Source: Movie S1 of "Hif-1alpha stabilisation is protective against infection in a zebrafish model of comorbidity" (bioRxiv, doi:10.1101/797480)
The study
The authors combine two challenges in living zebrafish larvae, a cut across the tailfin and infection with Mycobacterium marinum (Mm, a close relative of the human TB bacterium), and test how stabilising the transcription factor Hif-1α affects neutrophils and infection.

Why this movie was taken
It is an example larva with Hif-1α stabilised by dominant active hif-1αb RNA, injected at the one-cell stage. The tailfin was cut, and Mm was injected locally into the 26th-27th somite as a second challenge about 4 h later. Neutrophils express Kaede, a green protein that turns red when photoconverted; those at the wound were converted 4 h after wounding. Green cells are wound-naïve; red cells are wound-experienced and turn yellow in the overlay as they make new green Kaede. The Mm carry a red or far-red fluorescent vector; whether they are displayed here is not stated. Single-panel widefield fluorescence timelapse over a transmitted-light image; the clock runs from 0 to about 2 h 33 min, about 4 min per frame. No scale bar.

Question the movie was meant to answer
How do wound-experienced and wound-naïve neutrophils move in relation to the wound and the infection site when Hif-1α is stabilised?

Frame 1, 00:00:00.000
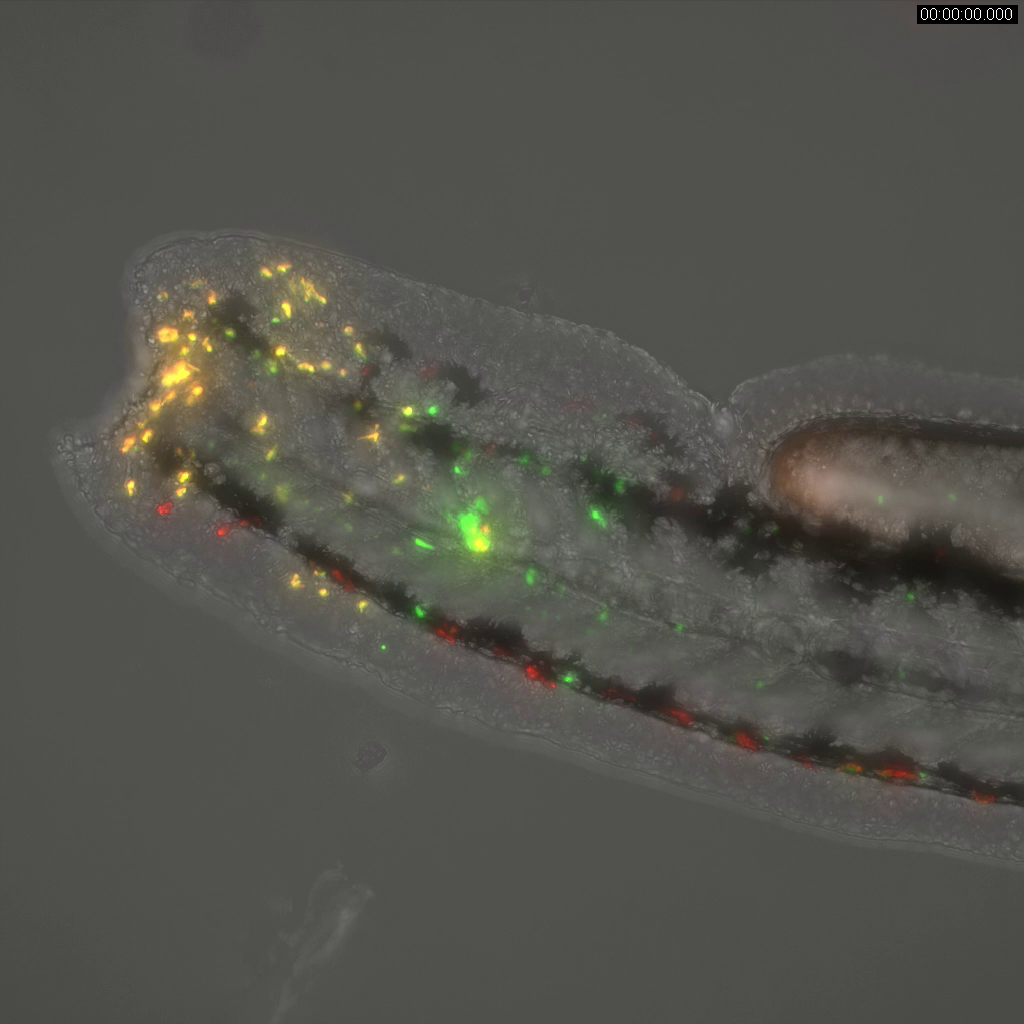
This is a zebrafish larval tail, ventral side up judging by the yolk extension and the vent notch, with the fin cut at its free end. Neutrophils made and stored in the ventral caudal haematopoietic tissue crawl towards damage signals and microbial products; at a wound they normally gather within hours, and many later leave by reverse migration. In other studies, stabilised Hif-1α delays that departure, raises nitric-oxide-derived species in neutrophils and lowers Mm burden (PMC3868520). The experiment asks whether neutrophils already engaged at a wound can be drawn to a second, infectious challenge, or whether naïve cells answer it.

The wound response is well established: wound-experienced neutrophils, carrying converted plus newly made Kaede, crowd the cut edge and scatter through the nearby fin, and a few already lie in the trunk partway to the cluster. Wound-naïve neutrophils lie along the ventral haematopoietic region and trunk. A dense, mainly naïve cluster sits in the trunk muscle between wound and vent, probably the Mm injection site, so recruitment there has apparently begun before the clock starts. Its small dual-signal patch could be wound-experienced cells or naïve cells overlapping red-labelled Mm. The purely red cells along the dorsal pigment stripe and at its tip are probably autofluorescent pigment cells, since they follow the stripe and carry almost no new Kaede. One frame cannot show who is moving where.

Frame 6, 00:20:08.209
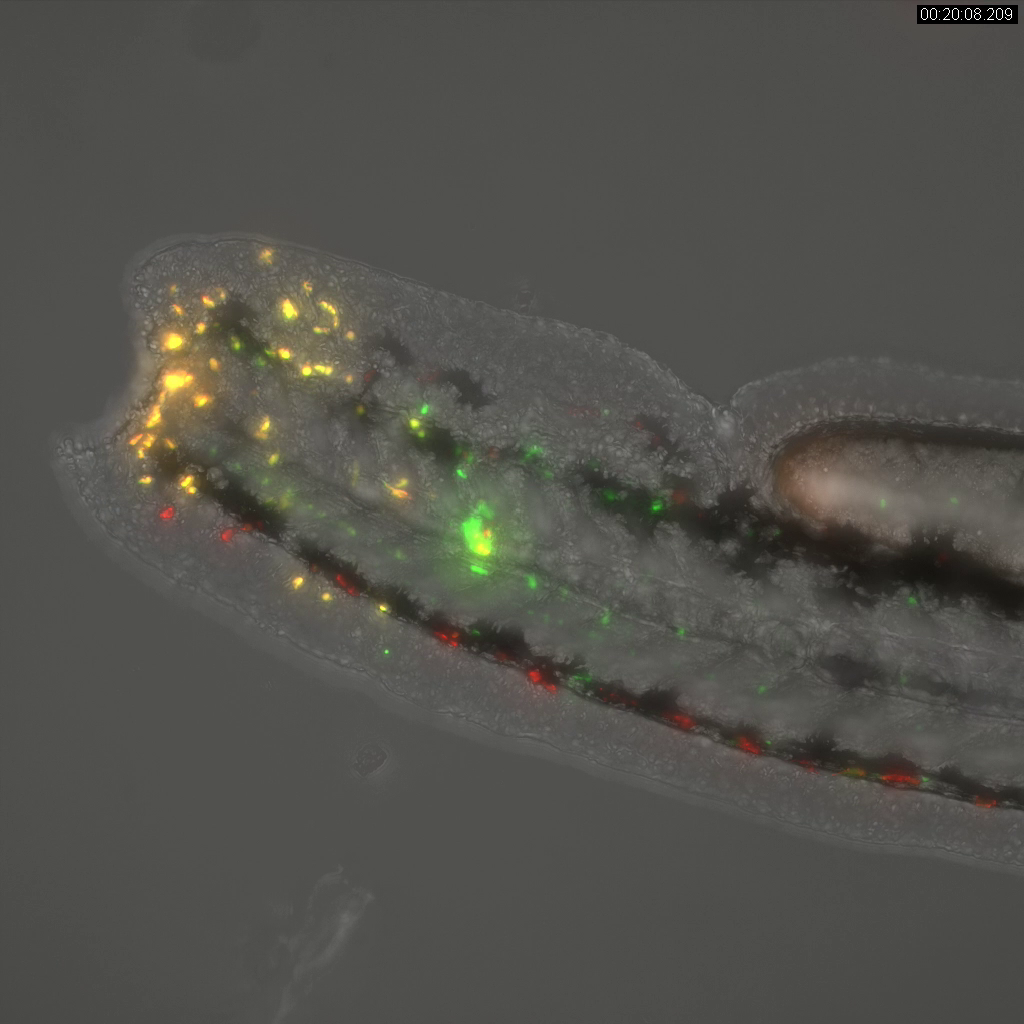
Both neutrophil populations are moving, and the injection-site cluster now appears to be drawing in at least one naïve cell. An elongated wound-naïve neutrophil that lay just wound-side of the cluster crawls to it within about 8 minutes, then stays at its dorsal edge. That directed approach followed by arrest suggests it is following a local attractant, probably bacterial products or signals from cells already there.

One wound-experienced neutrophil, already in the trunk at the start, also crawls away from the cut and covers about a third of its distance to the cluster without reaching it. On the way it overlaps a dimmer wound-experienced cell that stays put, so the two briefly look like one branched cell. The moving cell carries a clearly higher ratio of converted to new Kaede, which lets the two be told apart. Its advance could be attraction to infection, ordinary reverse migration or wandering. Most wound-experienced cells remain crowded at the cut edge or shuffle within the fin, so the wound still retains them. Not every naïve cell heads for infection: one in the ventral haematopoietic region and one beside the dorsal pigment move towards the vent instead.

The cluster's dual-signal patch stays put, so its identity remains unresolved.

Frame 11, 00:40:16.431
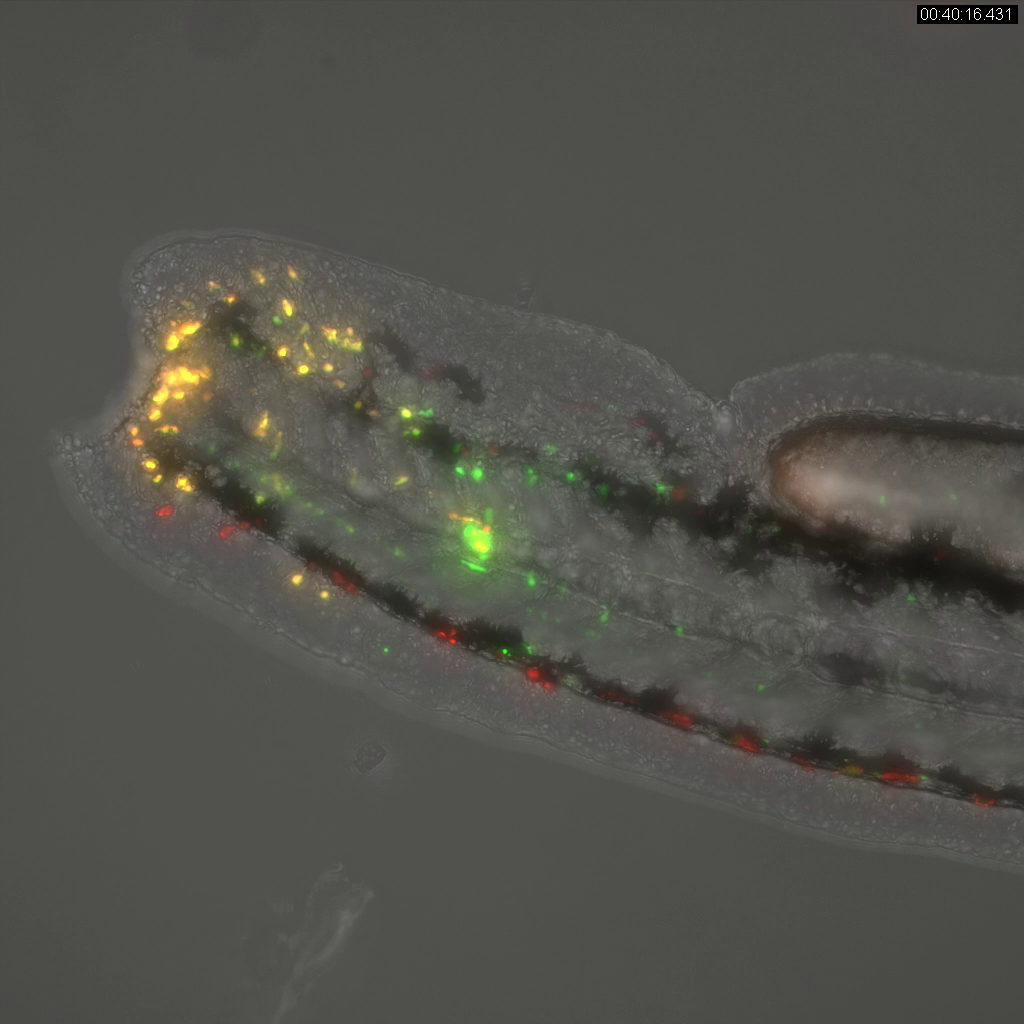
A wound-experienced neutrophil has now joined the injection-site cluster. The cell that was crawling through the trunk stretches towards the cluster, touches it within about 8 minutes, rounds up against it, then elongates along its ventral edge, still in contact at 40 minutes. A direct approach and about 12 minutes of contact fit attraction to infection better than wandering, so this Hif-1α-stabilised cell can apparently still respond to a second challenge. It was already outside the wound when the clock started, so the recruitment is of a cell that had left the cut, not of one seen leaving it. The dimmer wound-experienced neutrophil nearby does not follow and stays in place.

Recruitment is not one-way: at least one naïve neutrophil appears to crawl out of the cluster's ventral side towards the haematopoietic region, where it rounds up. Another beside the dorsal pigment moves wound-ward, then hesitates. Most wound-experienced neutrophils still crowd the cut edge or shuffle nearby, so local wound cues probably still outweigh the infection signal there. The cluster's original dual-signal patch remains fixed and unidentified.

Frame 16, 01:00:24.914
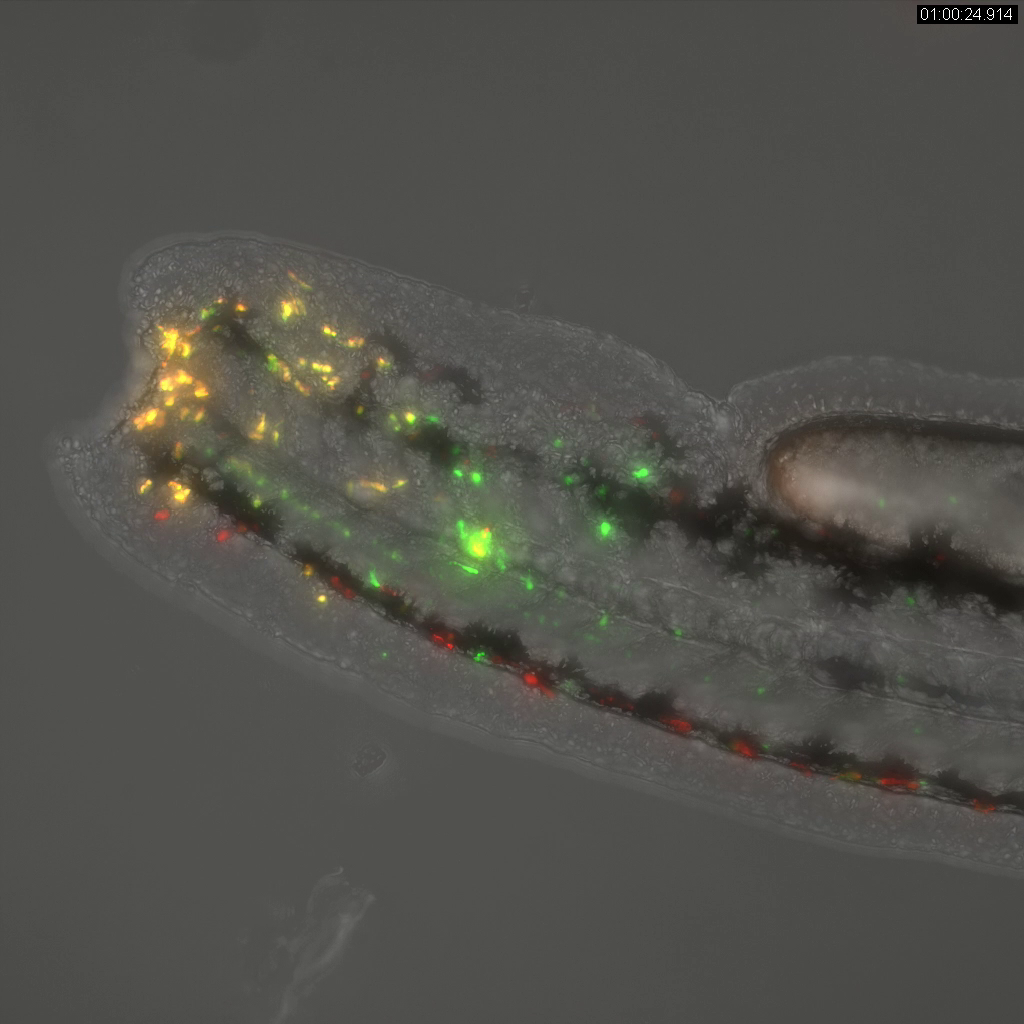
The wound-experienced neutrophil's visit to the injection-site cluster proves transient. It is still at the ventral edge at 44 minutes, detaches by about 48, then crawls wound-ward along much the same path it came by and ends stretched beside the dimmer wound-experienced cell partway along the trunk. Contact lasted perhaps 15-20 minutes. Such a cell can evidently reach the site, but wound cues, its neighbour or desensitisation to the infection signal may have pulled it off; none is distinguishable here.

Wound-naïve recruitment continues. An elongated naïve neutrophil leaves the ventral haematopoietic side at about 44 minutes and merges with the cluster by about 52, consistent with attraction to bacterial products or signals from cells there. Another, near the dorsal pigment, extends into the trunk and then can no longer be followed, while a bright rounded naïve cell appears vent-ward of the cluster, origin unseen.

Most wound-experienced cells still shuffle near the cut. The cluster keeps a small dual-signal spot, still unidentified, after this visitor has left.

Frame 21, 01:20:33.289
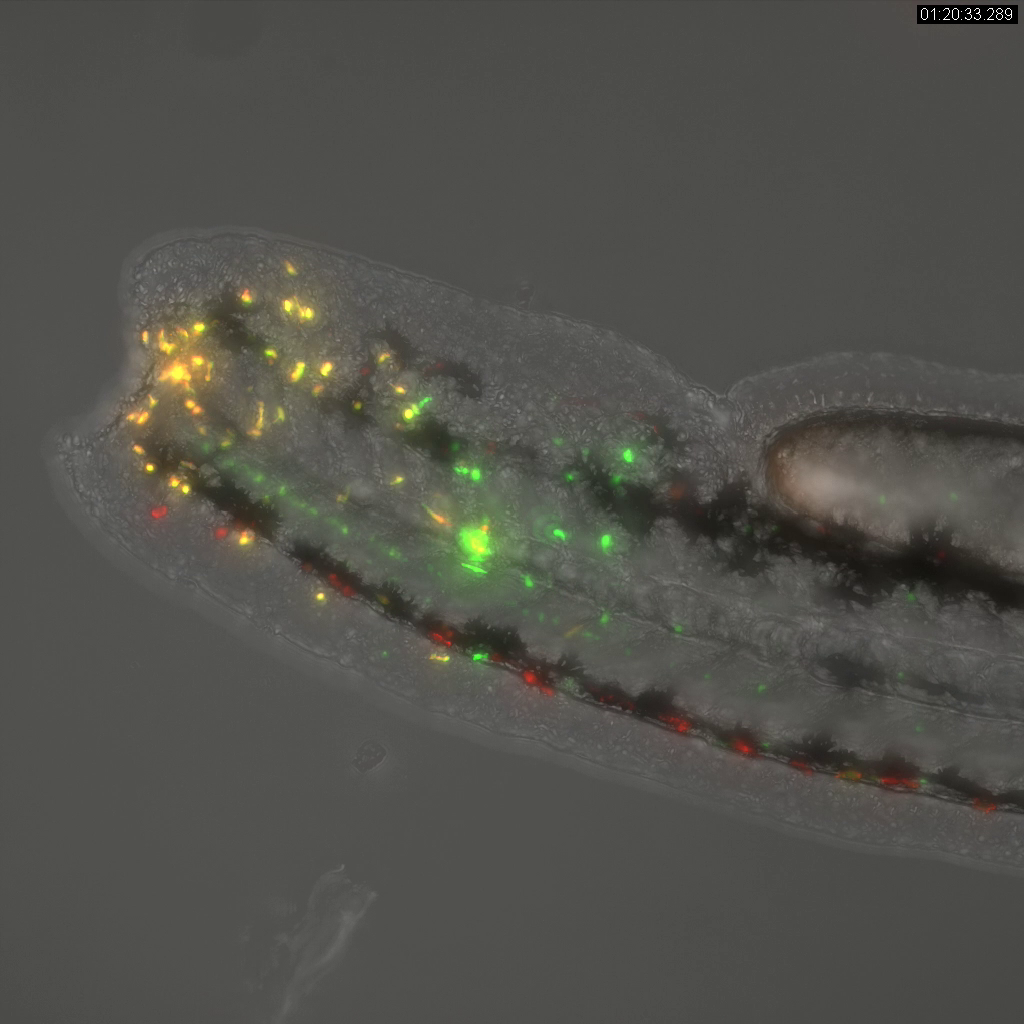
The same wound-experienced neutrophil is again heading for the infection site. For about 12 minutes it shuffles and changes shape partway along the trunk, having come back only about a third of the way towards the cut. Then it turns, stretches and crawls towards the cluster, so that by 80 minutes its long axis points at the cluster and its tip lies just short of the wound-ward, ventral edge. It overlapped its dimmer neighbour, but its higher ratio of converted to new Kaede and the neighbour's unchanged position identify it as the earlier visitor; a pause and then a polarised approach fits renewed sensing of infection signals.

Other wound-experienced cells leave the wound without choosing the infection. One crawls steadily from the cut through the dorsal fin, while dim dual-signal cells appear along the dorsal trunk, one already vent-ward of the cluster. These are probably reverse migrating, though their tracks are incomplete. Most still crowd the cut.

The naïve cluster persists, with one stretched naïve cell held along its dorsal edge. Another naïve cell appears vent-ward, origin unseen. The cluster's dual-signal spot remains unidentified.

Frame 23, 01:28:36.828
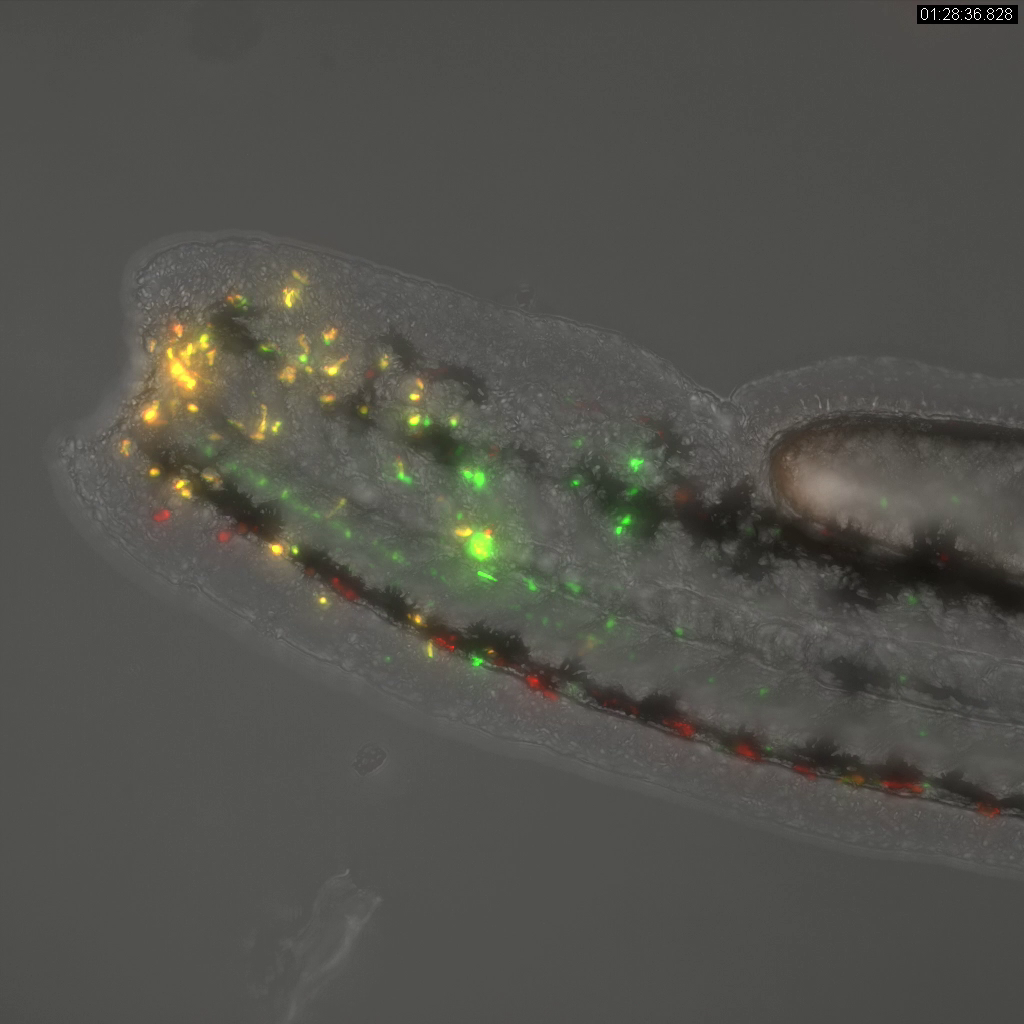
The same wound-experienced neutrophil now makes its second contact with the infection site. Stretched on approach, it reaches the cluster's wound-ward, ventral edge by about 84 minutes, branching as it arrives, and has shortened against it by 88. Elongated crawling followed by compaction on contact again fits attraction to infection signals, and shows that leaving once did not end this cell's responsiveness. Whether it stays longer than before is unknown. The cluster's original dual-signal spot is still visible separately.

The dimmer wound-experienced cell, parked in the trunk since the start, finally stirs: by 88 minutes it has shifted ventrally, overlapping a branched naïve cell whose origin is unseen. It does not turn towards the infection.

Naïve traffic remains mixed. A faint naïve streak links the ventral haematopoietic side to the cluster at 84 minutes and is gone by 88, so it was either a cell joining or a brief extension. One bright naïve neutrophil vent-ward of the cluster crawls ventrally, away from the infection.

At the wound, most experienced cells still remain, but one crawls vent-ward along the dorsal pigment stripe, consistent with reverse migration that bypasses the infection. Departure and recruitment to infection therefore appear separable.

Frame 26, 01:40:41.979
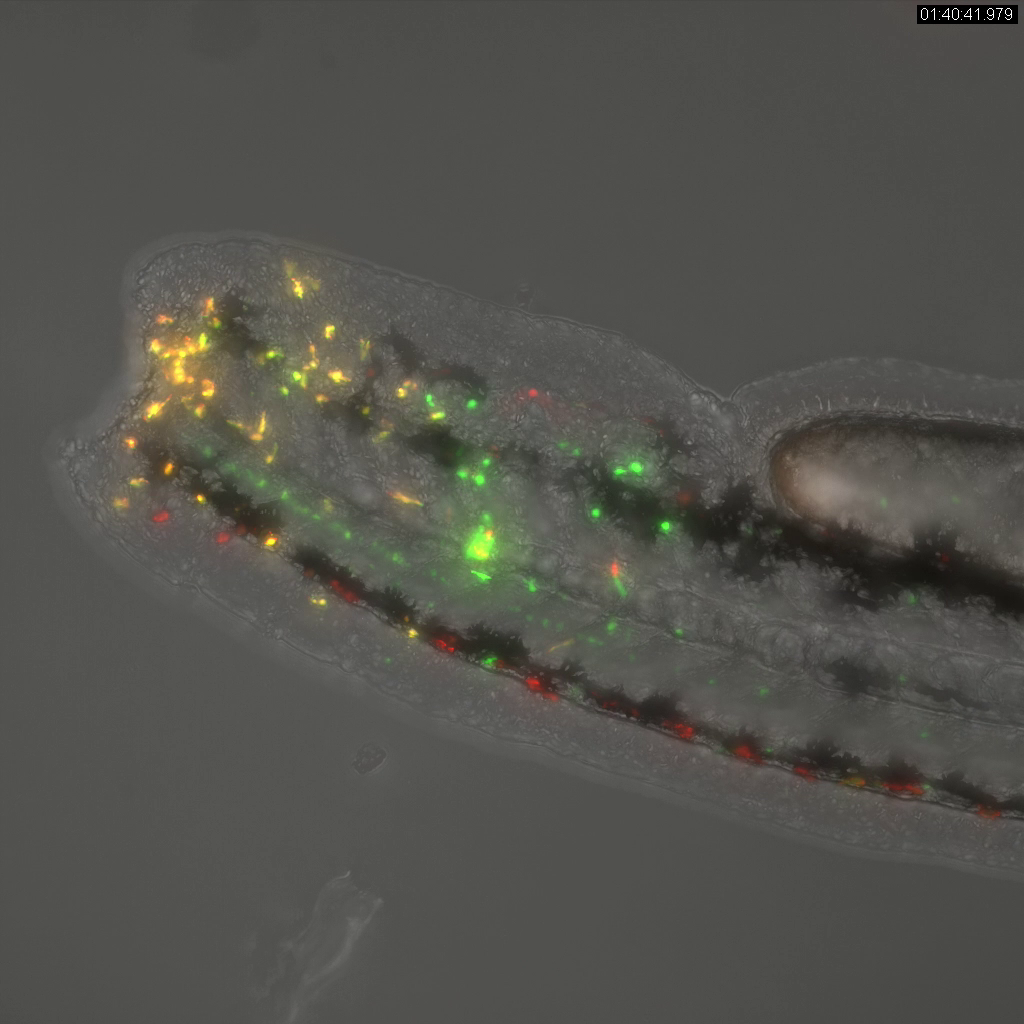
The second visit to the infection site also proves transient. The wound-experienced neutrophil still touches the cluster at 92 minutes, has detached by 96, then crawls wound-ward through the trunk, stretched out, by 100. Contact lasted roughly 8-12 minutes, and the cluster's dual-signal spot persists without it. Two short visits by one cell, each followed by withdrawal towards the wound, suggest that the infection signal can attract it but does not reliably hold it. Wound cues, desensitisation or repeated local sampling could explain this. Its dimmer neighbour has meanwhile crawled ventrally away from its trunk position, so the visitor now moves there alone.

The naïve neutrophils largely keep the cluster intact. Those on its ventral side rearrange, and a small naïve signal now bridges towards it, perhaps a joining cell. One vent-ward naïve cell crawls steadily farther away.

A displaced pair of converted and new Kaede signals vent-ward of the cluster is probably one fast wound-experienced cell, because converted signal leads new signal in other crawling cells too, as expected if the two are exposed in turn. It is heading ventrally past the infection, perhaps from the dorsal pigment, where a dual-signal cell brightened one frame earlier. Most wound-experienced cells still shuffle near the cut.

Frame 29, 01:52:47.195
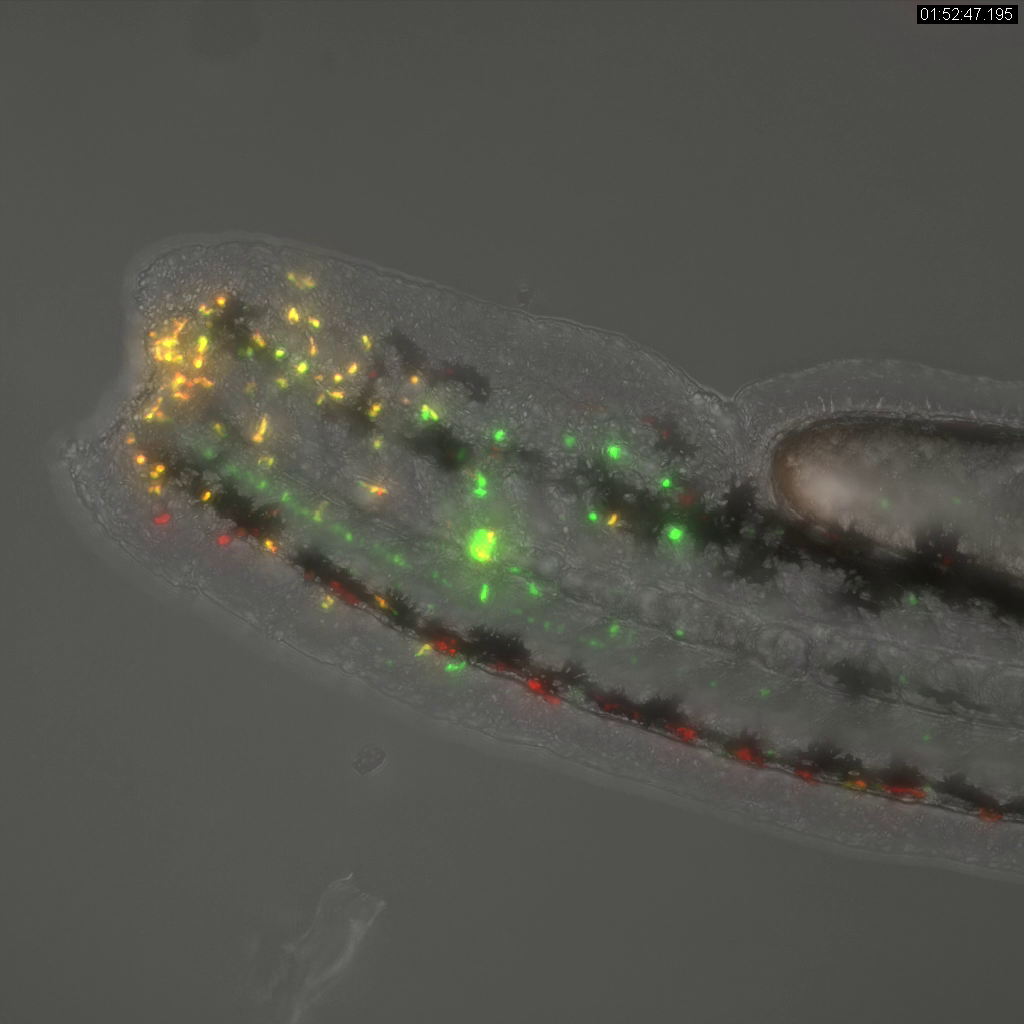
The infection site keeps exchanging wound-naïve neutrophils without losing its core. The small naïve signal on the cluster's ventral side draws close at about 105 minutes and can no longer be separated from it by 109, so that cell has probably joined. Meanwhile the naïve neutrophil along the dorsal edge, in place since about 8 minutes, rounds up, then elongates away from the cluster and separates. Leaving the infection is therefore not peculiar to wound-experienced cells, but this naïve cell stayed about 100 minutes, several times longer than either wound-experienced visit.

The wound-experienced visitor crawls farther wound-ward, then turns almost exactly where it turned after its first visit, about a third of the way back to the cut, and by 113 minutes is moving vent-ward again. It has not re-entered the wound, so the withdrawal is a limited excursion, which fits local searching better than a completed return. The displaced Kaede pair gives way to one compact dual-signal cell near the ventral haematopoietic region, confirming a fast cell that bypassed the infection.

Along the dorsal pigment, a naïve cell crawls wound-ward as a wound-experienced cell edges vent-ward, so opposing guidance responses coexist. Most wound-experienced cells remain near the cut, and the cluster's dual-signal patch persists.

